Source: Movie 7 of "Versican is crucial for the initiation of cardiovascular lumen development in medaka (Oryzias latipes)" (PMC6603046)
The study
The authors screened chemically (ENU) mutagenised medaka (Oryzias latipes) for embryos with heart and vessel defects, and study the part played by versican, a proteoglycan of the extracellular matrix, in the developing heart and blood vessels. Medaka embryos develop outside the mother and are transparent, so they can be watched live.

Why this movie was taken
It belongs to a knockdown test. A morpholino designed against the ATG (start) region of versican mRNA was injected at the one- or two-cell stage into embryos from a wild-type cross, at 0.1 or 0.5 mM; a standard control oligo was used in parallel. Embryos were scored at 2.5 days post-fertilization. One versican-morpholino embryo is shown in a single greyscale panel with no fluorescent marker. The dose, exact age, frame interval and scale of this movie are not given, and no structure is labelled.

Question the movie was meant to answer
What do the heart and blood circulation look like in a living embryo injected with versican morpholino?

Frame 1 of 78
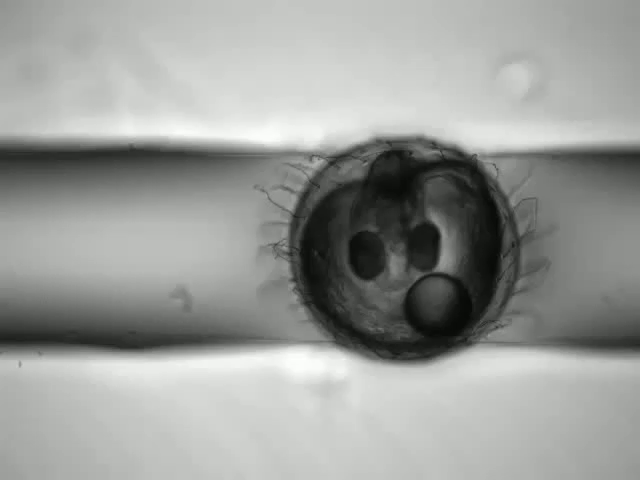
This is a living medaka embryo still inside its egg coat, the chorion, whose attaching filaments and short villi fringe the outside. The embryo lies over a large yolk, with two dense, oval eyes flanking the brain and a single round oil droplet, a lipid store, near the head. The trunk probably leads away from the eyes toward the dark, out-of-focus tissue at the opposite edge of the yolk.

In normal medaka, the heart begins as a tube beneath and just ahead of the head: an endothelial lining and a muscle layer separated by extracellular matrix, the cardiac jelly. It pumps blood through the body, and the blood returns through vessels spread over the yolk. Versican binds hyaluronan in that matrix, and in other vertebrates its loss disrupts heart chamber and valve formation. The morpholino should block translation of versican mRNA, so the test is whether the heart still forms, beats and drives blood.

At this moment the embryo has a well-formed head and eyes, so early patterning of the head has gone ahead. The heart should lie in the paler region between the eyes and the yolk ahead of them, but I cannot outline a chamber or a blood-filled vessel there. A single frame cannot show beating or flow.

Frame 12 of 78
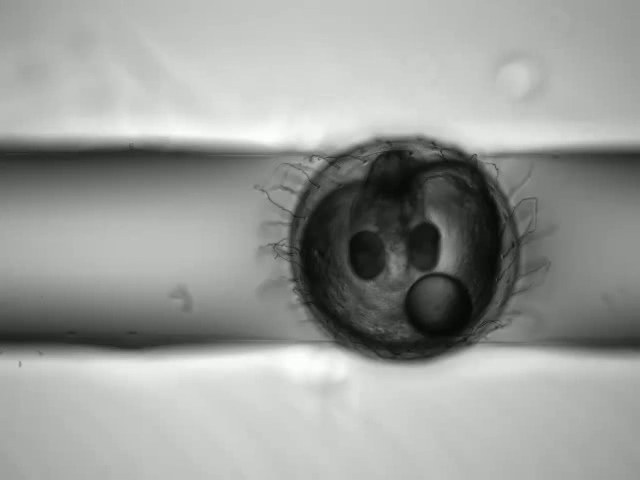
The heart has formed and is beating. A slender, pale tube with one thin dark wall runs from beneath the head, between the eyes, to the yolk beside the oil droplet, about one eye length away. Late in this interval a contraction passes along it: the yolk end changes first (frame 8), then the middle, where the wall is drawn toward the droplet (frame 10), then the end under the head (frame 12). In fish the yolk end is the venous inflow and the head end the arterial outflow, so the wave probably runs in the normal pumping direction.

In normal medaka, the heart first beats at the 16-somite stage and blood begins to circulate soon after, at 18-19 somites [PMC3936829]. The contracting muscle tube therefore got through its first steps in this injected embryo. I can follow no stream of blood cells across the yolk, and the trunk and yolk margin stay still, so the beat is the only clear movement. One contraction cannot give a rhythm, and whether it pushes blood cannot be told yet.

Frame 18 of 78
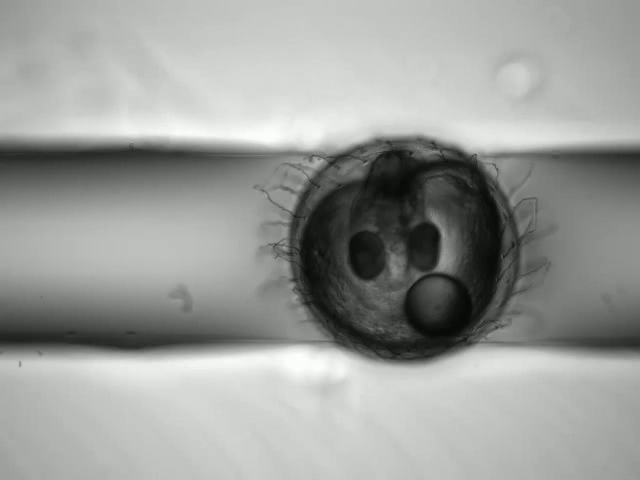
The heart tube relaxes after its first contraction. The middle wall is back in its resting place by about frame 14 and the end under the head by about frame 16, and no new contraction starts before frame 18. A young heart tube needs this pause to refill from its yolk end, but I cannot see blood entering it, and no stream of cells crosses the yolk.

The beat shows that the embryo is alive, which fits its sharply outlined eyes and intact yolk. In zebrafish, embryos this small get enough oxygen by diffusion to live for days without blood flow, and the same probably holds for medaka. A well-formed head could therefore coexist with a heart that beats but moves little blood. A general developmental delay from the injection could look similar, because a normal medaka heart beats for a short time before circulation begins, and only comparison with control-oligo siblings would separate the two.

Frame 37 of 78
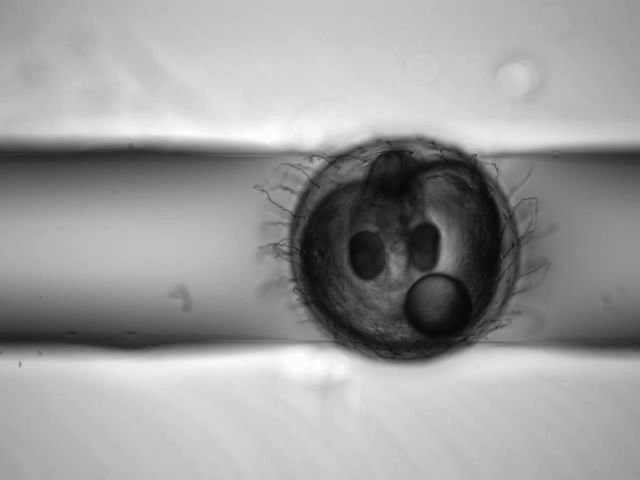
The heart beats again in the same order. The yolk end changes at about frame 22, the middle narrows at frames 24-25, and the end under the head follows at about frame 26, fourteen frames after the first beat at each level. The middle wall moves in by a little under a tenth of an eye length and then springs back. The nearby edge of the oil droplet shifts very slightly with the beat, as if the heart were mechanically coupled to the yolk surface. By about frame 30 the tube is at rest, and the yolk end starts a third contraction near frame 36. The tube therefore conducts a wave from end to end and recovers between beats, so the muscle cells are probably coupled electrically.

I still see no cells streaming over the yolk. In normal medaka, the first red cells form in the trunk and enter the yolk vessels only once the heart pumps. They are pale at this age, so without a label they are recognised mainly by their movement. Those cells could be held in the trunk, which is out of focus here, so missing flow cannot separate blood that formed but is not pumped from blood that never formed.

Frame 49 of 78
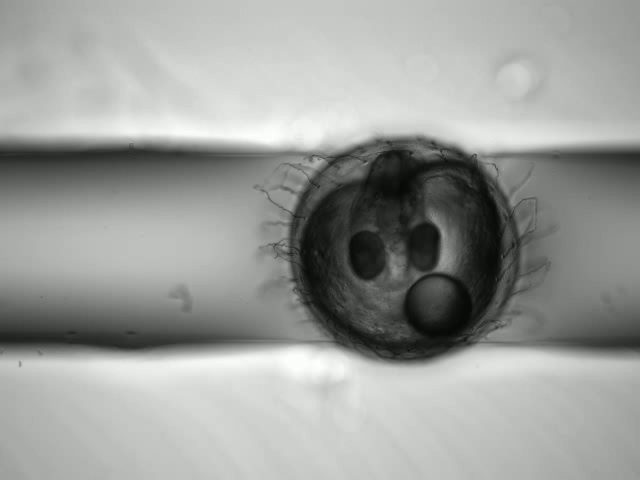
The third contraction completes its run: the middle of the heart tube narrows at frames 38-39 and the end under the head at about frame 40, again fourteen frames after the same steps of the previous beat. The tube is relaxed by about frame 44 and stays quiet to frame 49. Its rhythm is so far regular, with no skipped beat, which suggests a working pacemaker, normally at the venous end in fish. No blood stream or trunk twitch accompanies it.

A heart that beats but pumps poorly can leave a slower sign. In other fish embryos with poor heart function, fluid often collects around the heart and swells the pericardial space. Here the tube crosses a pale gap between head and yolk, but I cannot outline the edges of a fluid space, and the gap does not visibly grow over these frames. That does not argue for a healthy heart, because oedema often develops only later.

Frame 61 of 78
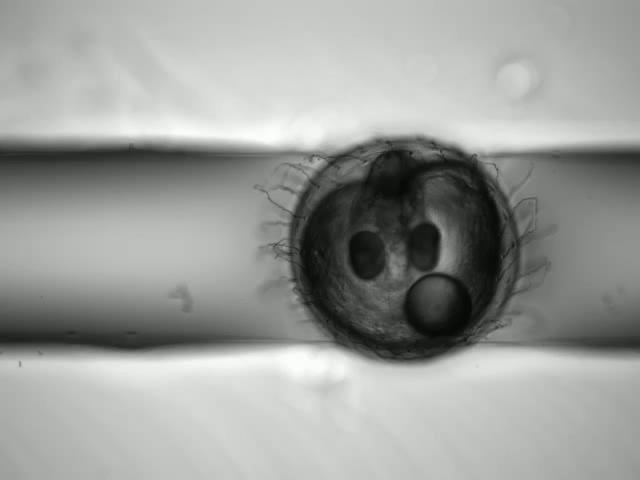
The heart makes its fourth contraction on schedule, from the yolk end (frame 50) through the middle (frames 52-53) to the end under the head (frames 54-55), but no blood stream goes with it. In normal medaka, paired veins called the ducts of Cuvier carry blood from the trunk across the yolk on either side of the head and back to the heart. On the yolk beside the eye nearer the oil droplet, the fine surface texture stays fixed, and I can follow no vessel or moving line of cells. In the same study's 50-hour wild-type embryo, seen at similar size, flow along a vein at the yolk edge is obvious, whereas in its 50-hour lht mutant the movement is confined to the heart. This embryo resembles the mutant in that respect. That fits little or no venous return, but sparse, pale cells could still pass unseen, and the egg coat, focus and view differ here.

The eyes bear weakly on developmental delay, which could leave a heart that beats but has not yet started circulation. In normal medaka, retinal pigment generally appears within about a day of the start of circulation, and these eyes are dark throughout. If that darkness is pigment, delay is less likely to explain the missing flow, but thick, unpigmented eye tissue can also look dark in transmitted light.

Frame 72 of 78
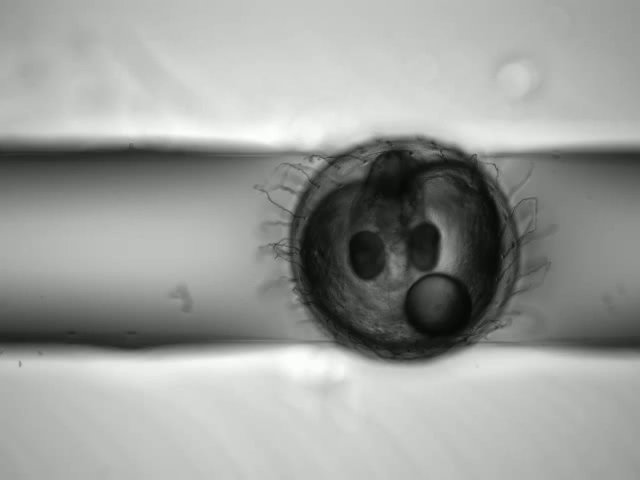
The heart beats a fifth time with the same interval and order: yolk end at frame 64, middle at frames 66-67, end under the head at about frames 68-69, then relaxation. A silent heart is therefore excluded, and the open question is whether this beat moves blood. I can still follow no blood stream over the yolk.

A missing stream with a preserved rhythm points away from the contractile machinery and fits a fault of shape or plumbing. Versican lies in the matrix between the heart's muscle and inner lining. Mouse embryos lacking versican have no endocardial cushions, lose part of the heart formed from the anterior heart field, and have thin, dilated heart muscle [PMC3930639]. If this knockdown works similarly, the muscle could contract while a misshapen, blocked or poorly connected tube moved little blood. Here the visible tube looks slender, and I cannot separate chambers, valves or the inner lining, so an ineffective heart is supported but its fault is not shown. An unconnected vein or too few blood cells would look the same.

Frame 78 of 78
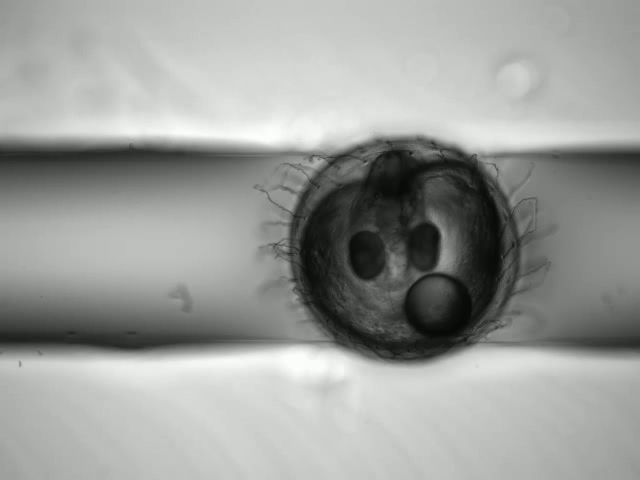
The heart rests after its fifth beat until the last frame, when the yolk end begins to change again (frame 78), fourteen frames after the previous beat began there. Five complete contractions have now crossed the tube at an even interval, each from the yolk end toward the head. The movie therefore shows an embryo with a well-formed head and a rhythmically beating heart but no visible circulation. That is compatible with versican being needed to make the heart or its vessels work as a pump rather than to start the beat, but blood too sparse or pale to see is not excluded.

Nor can one injected embryo tie the missing flow to versican. An ATG morpholino blocks translation only partly and its effect varies with dose, and in fish morpholinos can also cause off-target defects, including cell death and delay. The intact head and regular beat argue against gross toxicity but not against a subtler effect. A stronger link would come from scored control-oligo siblings, a matching defect in a versican mutant, or rescue with versican mRNA that the morpholino cannot bind.

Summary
In normal medaka, the heart begins as a muscle tube lined by endothelium, with extracellular matrix between the two layers. Versican is part of that matrix and binds hyaluronan there. The beating tube drives blood through the body, and veins spread over the yolk return it to the heart. The heart starts beating, and circulation soon follows, at about 44-50 hours [PMC6384692]. Here a morpholino should reduce versican translation.

At frame 1 the embryo already has a well-formed head with two dark eyes, lying on an intact yolk with one oil droplet. A slender heart tube runs from beneath the head to the yolk beside the droplet, about one eye length away, and it beats. Contractions cross its middle at frames 10, 24, 38, 52 and 66, a regular interval of fourteen frames, and a sixth begins at the yolk end at frame 78. Each wave starts at the yolk end, probably the venous inflow, and reaches the end under the head about four frames later. I could follow no blood cells crossing the yolk, including beside the eye nearer the oil droplet, and no trunk twitch. Head development and heartbeat have therefore gone ahead without visible circulation. The frame interval is not given, so the beat cannot be turned into a heart rate or compared with a normal one.

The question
The heart is present, narrow and beating rhythmically, with a wave that travels from the yolk end toward the head (for example frames 22 to 26 and 50 to 55), while no blood stream can be followed over the yolk in any interval. This fits a heart that contracts but moves little or no blood. The same study's wild-type embryo at 50 hours shows obvious flow along a yolk vein at similar size, and its lht mutant at that age shows movement only in the heart, as here. Chambers, valves and the inner lining cannot be resolved, so the fault could lie in heart shape, vessel connection or blood supply. Pale or sparse cells could be missed, and a beating heart before circulation also occurs briefly in normal development. One embryo, without a control-oligo sibling here, cannot show that versican loss is the cause.

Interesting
First, the trunk-side tissue forms a dense mass in a notch of the yolk margin, and it stays unchanged. It may be a trunk seen end-on, or a thickened or shortened body axis. I favour viewing angle, with low confidence. Side views of dechorionated knockdown and control siblings, with body length measured, would decide.

Second, the trunk never visibly twitches although the heart beats, while the yolk margin on the oil-droplet side creeps outward by about one hundredth of the yolk's width, mostly after frame 25, against a still egg coat. The stillness could reflect anaesthesia, a short recording or age. The creep may be part of a slow yolk contraction, known in medaka, with low confidence because it is so small. Longer recordings of untreated siblings, with touch tests, would separate these.

Third, the eyes are dark while I cannot make out pigment cells on the yolk. Retinal pigment may have formed before, or without, normal yolk pigment cells, which in medaka often gather along vessels. Confidence is low, because thick eye tissue also looks dark. Colour imaging of staged siblings, with a vascular reporter, would test whether pigment and vessels are missing together.

